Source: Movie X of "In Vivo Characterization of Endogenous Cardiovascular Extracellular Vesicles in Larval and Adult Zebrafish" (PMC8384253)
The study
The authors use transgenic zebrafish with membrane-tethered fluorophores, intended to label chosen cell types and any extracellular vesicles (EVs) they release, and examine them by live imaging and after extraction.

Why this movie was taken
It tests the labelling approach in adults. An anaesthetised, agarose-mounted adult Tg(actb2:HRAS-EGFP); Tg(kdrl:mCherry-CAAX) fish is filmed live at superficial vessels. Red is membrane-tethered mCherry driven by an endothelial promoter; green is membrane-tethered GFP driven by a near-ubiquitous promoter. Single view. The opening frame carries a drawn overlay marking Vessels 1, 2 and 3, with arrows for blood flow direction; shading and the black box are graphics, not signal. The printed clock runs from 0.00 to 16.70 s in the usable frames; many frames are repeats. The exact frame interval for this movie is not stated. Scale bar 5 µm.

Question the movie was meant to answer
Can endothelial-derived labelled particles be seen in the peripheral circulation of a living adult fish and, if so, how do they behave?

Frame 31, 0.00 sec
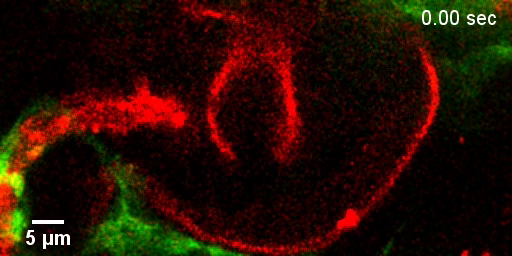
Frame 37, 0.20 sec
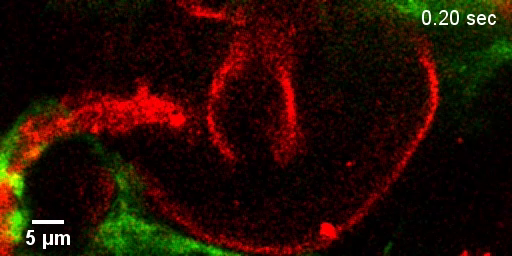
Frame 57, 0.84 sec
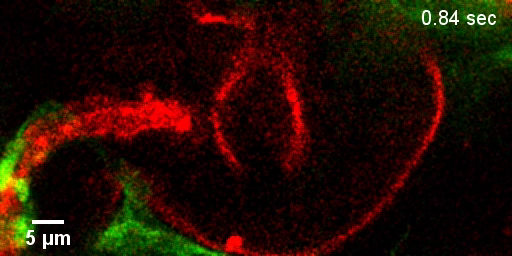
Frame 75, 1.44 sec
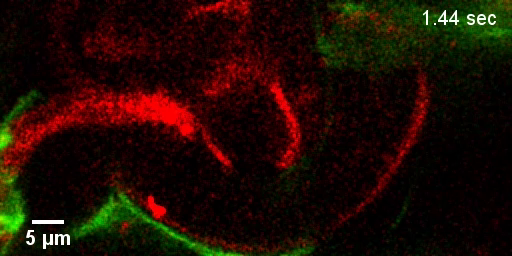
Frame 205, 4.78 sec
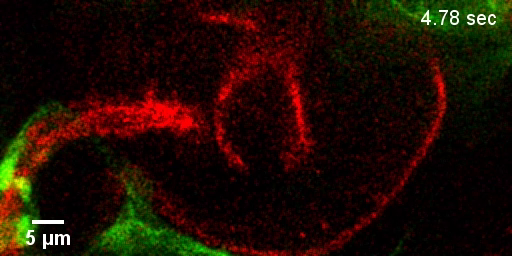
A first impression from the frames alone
A thin EGFP-positive strand repeatedly spans the path that the overlay draws as open Vessel 1 lumen. At 0.00-0.84 s the EGFP-positive spur continues as a faint curved strand to the opposite wall. This closes off a round downstream lumen profile roughly 13 µm across. The strand is absent at 1.12-2.22 s, when the section has changed, and it returns in much the same place at 4.78-4.90 s, so it is a lasting structure and not noise. The authors' flow arrow crosses it. The large body dims and slows beside the spur tip at 1.65-1.95 s, as if the blood passed over or under something there. The simplest inference is a vessel wall that folds in depth, so the section cuts a saddle between two limbs. A ridge, a partial septum, an intraluminal pillar or a valve-like flap that narrows the passage are less likely but would matter for flow and particle capture. The earlier notes treat the spur only as tissue beside the vessel.

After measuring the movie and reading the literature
Apparent strand across vessel follows tissue motion
A faint green line that seems to cross one adult zebrafish blood vessel is real labelled tissue, but it comes and goes with the fish's rhythmic movement, most likely because the imaged plane moves onto and off the shared wall where the vessel bends around a tissue ridge, although depth was never imaged.

What cannot be decided comes first. There is no depth stack, so the three-dimensional shape is inferred, and tracking particles across the site had no power: 0 of 22 tracks crossed with the strand visible, 2 of 154 with it weak or gone. Everything below concerns one vessel in one fish.

The green strand is real. A search not tied to a fixed line, asking whether green signal bridges the spur and the opposite wall, separates all 44 strand-on frames from all 40 strand-off frames. The strand is about 2 µm wide, returns to within about 0.5 µm, and bounds a round profile 11-12 µm across. Closure is strong in two of 14 motion cycles; partial signal returns in seven and fades as the preparation drifts.

Its visibility follows tissue motion. Anatomy on the other side of the field predicted strand contrast in held-out cycles at r=0.93, and at 0.82 within cycles after slow drift is excluded. Ten of 14 cycles had r of at least 0.69; the other four, in which the strand had almost vanished, did not. Sliding of the image alone does not explain this. After best alignment, clear strand-off frames still match strand-on anatomy only at 0.60-0.77, against 0.97-0.99 between strand-on frames. However, sideways shift also correlates with the strand (rho 0.89), so depth change and deformation are not separated.

The simplest anatomy is a vessel bending over a ridge of tissue, cut sometimes through the open arch and sometimes through the wall its two limbs share. The strand continues the spur, whose tip moves toward the opposite wall as the strand appears (partly circular). A single large body dims where the strand is partly back, then brightens, slowing gently from 22 to 12 µm/s without stopping. Some evidence is weak: the strand has no red peak of its own, and red on the spur's downstream face, present in 94% of strand-on frames, also appears in 40% of early strand-off frames. A true ridge or septum, a cell process on the outer wall, or a flap moving in phase with the same rhythm are less likely but not excluded.

Figure 4J draws Vessel 1 as a bending tube and shows only strand-absent sections; no passage read mentions the strand. Depth motion altering single-plane signals is already documented. What remains is a caution: in this movie the drawn flow path is visible as open lumen only in some tissue positions.

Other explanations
1. Fixed intraluminal ridge, partial septum or pillar that narrows flow: about 10%. It too would appear and vanish with section, so Claim 1 does not exclude it. Against: one large body passes without stopping (n=1); the strand continues the spur; no narrowing was measured.
2. Perivascular cell process or grazing outer wall seen through axial blur: about 8%. For: green without a red peak, about 2 µm wide. Against: sharp round lumen edge beside it.
3. Independently moving valve-like flap: about 3%. Against: distant anatomy predicts it (within-cycle r 0.82) and it returns to the same line. For: a flap driven in phase with the same heartbeat or breathing would also correlate, so this is not fully excluded.
4. Noise, compression or repeated frames: under 1% (44 of 44 on frames above 40 of 40 off frames, unique frames only).

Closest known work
Nearest: PMC7318612 (opened in part). Axial motion in single-plane live imaging changes apparent signals and can be read from blood-vessel anatomy; shifts up to 5-8 µm. Same: visibility tracks tissue motion read from other anatomy. Differs: mouse synapses, calibrated with a reference volume. Left as new: only that this happens in this movie.
PMC10706262 (opened in part): pillars, folds and endothelial bridges in the larval zebrafish caudal vein plexus, shown in 3D. Same: thin structures crossing a lumen. Differs: developing plexus; a pillar is not shown here.
PMC12517346 and PMC12927525 (opened in part): adult gill vessels and pillar cells; in the passages read, no such strand. The exact vessel here is not identified.
PMC6026200, PMC8175082: search hits only, not opened.

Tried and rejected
Particle crossing: 0 of 22 tracks crossed with the strand on, 2 of 154 with it weak or off, some links doubtful; no power. Spur-tip row as sole marker: partly circular. Pure in-plane shift as explanation: translation leaves a poor match in clear off frames and a position-free search finds no bridge, but in-plane shift correlates strongly. Red lining as exclusive to strand-on sections: rejected, also in 40% of early off frames. Large-body slowing as evidence of an obstacle: gradual, n=1. White label pixels first read as scale bar; corrected.

